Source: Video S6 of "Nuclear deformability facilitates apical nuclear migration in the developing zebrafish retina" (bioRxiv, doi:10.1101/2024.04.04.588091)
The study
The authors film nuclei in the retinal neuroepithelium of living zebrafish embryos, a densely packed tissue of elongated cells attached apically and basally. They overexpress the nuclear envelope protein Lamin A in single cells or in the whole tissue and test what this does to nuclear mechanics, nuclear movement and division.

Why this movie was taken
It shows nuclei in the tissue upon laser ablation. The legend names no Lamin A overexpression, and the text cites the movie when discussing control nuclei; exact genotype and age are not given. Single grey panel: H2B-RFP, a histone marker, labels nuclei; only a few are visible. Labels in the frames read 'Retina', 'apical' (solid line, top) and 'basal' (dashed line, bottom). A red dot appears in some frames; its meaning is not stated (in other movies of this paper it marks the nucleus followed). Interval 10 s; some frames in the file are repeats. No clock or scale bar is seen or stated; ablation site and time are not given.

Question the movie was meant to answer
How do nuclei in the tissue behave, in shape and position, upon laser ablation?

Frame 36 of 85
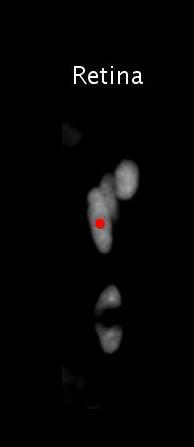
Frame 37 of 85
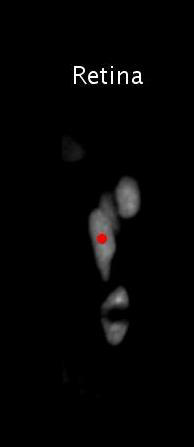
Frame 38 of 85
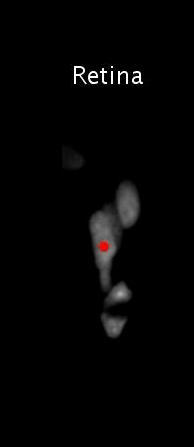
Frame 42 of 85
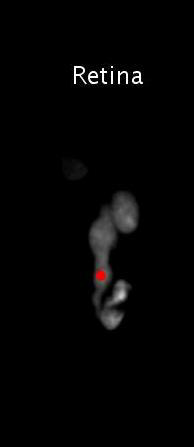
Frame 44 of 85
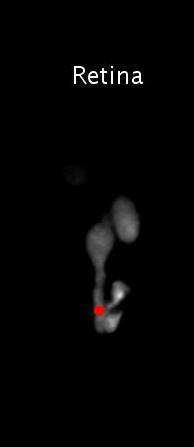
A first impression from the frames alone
The inflow has separate phases (jump, shared pause, sustained flow) and then reverses, instead of one decaying release. Seen: intact nuclei make their largest step in the first frame after the cut. The plump nucleus's centre and the followed tip then both almost stop around frames 38-40, and both resume basal movement by frame 42. The plump nucleus keeps moving at a fairly steady rate until about frame 51, then stops and turns apically within a few frames. The notes put the tip's stall down to a local tight spot, but the simultaneous pause of a second nucleus suggests a tissue-scale cause. Inference: a first elastic recoil may be followed by a slower active phase, such as a pulse of wound-induced actomyosin contraction that then relaxes. Passive release of crowding alone would be expected to slow towards a plateau and would not readily explain the restart or reversal. Movement through the imaged depth and drift are the main alternatives.

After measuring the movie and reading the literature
Nuclei rush towards a cut, then retreat
After a laser cut through one nucleus in the fish retina, three intact neighbours in one movie jump towards the cut and then move on more slowly; two of them pause briefly while the third does not, and the later retreat is partly a movement of the whole picture.

What cannot be tested comes first: this is one ablation, with no fixed landmark, depth data or myosin marker. What drives the movement is therefore inference.

The cut splits a nucleus between frames 35 and 36. In the next frame 3 of 3 trackable intact nuclei jump basally by 16-20 px, while the lower half of the cut nucleus moves apically. The first reader saw this correctly, and the pause is also real in the image: the plump nucleus and the upper part of the followed nucleus both stop over frames 38-40. No frames are repeated there.

The pause is not tissue-wide. The faint third nucleus moves on by 3.0 and 3.6 px per frame, so the count is 2 of 3, and both halves move apically by 5-6 px per frame in 37-39. Against the lower half the plump nucleus does not pause; against the upper half it does, and the faint nucleus nearly stops two frames later relative to the mean of the halves. The result depends on the reference chosen, and neither half is fixed. An apical shift of the picture or a local obstruction could contribute; neither is proved.

A single exponential decay fails for the plump nucleus in every frame of reference. Fast and slow relaxation of about 0.8 and 8 frames fits the plump nucleus relative to the lower half and the faint nucleus in the image, but two exponentials are no better than simpler curves in the other frames of reference. Failure of one exponential is not evidence for activity, as crowded viscoelastic material commonly relaxes on several time scales (established knowledge).

The reversal is contaminated and not uniform. The halves account for about 29% of the plump nucleus's flow over 41-51 and 48% of its reversal; all three also swing sideways, and brightness suggests movement in depth. Relative to the halves, the plump nucleus retreats by 25-26 px. The followed nucleus instead approaches them by 3-6 px over 51-63 and ends with a retreat of only 5-11 px. So the wound-relative retreat at the time of reversal is seen in 1 of 2 nuclei, which speaks against one shared relaxation.

The paper calls the behaviour fluid-like and gives no kinetics; seven figures opened show no ablation, nor do the three other movies. Inward shift after ablating a cell body is known in mouse neuroepithelium. What remains is a time course of probable compression release, with an unreplicated partial retreat. The 2019 source could not be opened.

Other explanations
1. Wound-induced contraction that later relaxes (first reader), about 15%. For: pause in 2 of 3 intact nuclei, restart, and retreat on a plausible time scale. Against: the faint nucleus does not pause in the image; when the plump nucleus retreats from the halves (51-63) the followed nucleus approaches them by 3-6 px, 1 of 2, which a common relaxation does not readily give. Myosin, calcium: untested.
2. Stage, embryo or focus movement as sole cause of pause, late flow and reversal, about 20%. For: shared x and y movement, synchronous brightness change; a small apical shift at 38-39 would slow several nuclei together and add to the apical step of both halves. Against: the faint nucleus moves on; about 71% of the plump nucleus's flow and half its reversal remain relative to the halves. As a contributor, very likely.
3. Individual shape recovery or refilling by unlabelled cells, about 15%. For: the followed nucleus withdraws its tail and changes shape; retreats differ between nuclei. Against: the plump nucleus was not threaded through a gap; unlabelled cells are invisible.
4. Repeated or spliced frames: repeats excluded for 33-85.

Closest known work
Nearest opened: PMC5931692 (passages; mouse cerebral wall). Same: ablating a cell body in a neuroepithelium gives a quick inward shift of the surroundings, read as release of compression. Differs: apical M-phase cells, process displacement and soma shrinkage; no slow second phase or reversal in the passages read. Its biphasic nuclear movement is normal basal migration. What is left as new: a time course for nuclei in zebrafish retina, in one ablation.
PMC12063663 (passages opened; zebrafish retina, same label): nuclear packing near theoretical limits; no nuclear ablation in the passages read.
PMC7538155 (search abstract only): nuclear crowding and nonlinear diffusion in the zebrafish retina.
PMC6893293 (search abstract only): light-released calcium makes Drosophila cells contract within about a minute; a possible kind of mechanism for rival 1.
Yanakieva 2019 (JCB and preprint) could not be opened and may report this ablation.

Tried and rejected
Watershed segmentation of the plump nucleus merged with or was cut off from its neighbour in several frames; replaced by template tracking. The first tracker stuck at zero displacement (fixed). The bulb's top edge was unreliable because the hidden nucleus overlaps it; replaced by template tracking with five starts, which follows part of a nucleus that changes shape. Late tip positions in a check merge with the lower half and were not used. The faint nucleus is clipped at the left until about frame 41 and fades, so its track is the weakest. The red dot jumps 35 px between 43 and 44 and was not used. Drift in Video 1, 0.5 and 1.4 px per min (checks failed, 26), has another scale and is no direct control. My earlier statement that the pause is only a local obstacle plus small shift was too strong: the followed nucleus's upper part pauses with the plump nucleus.

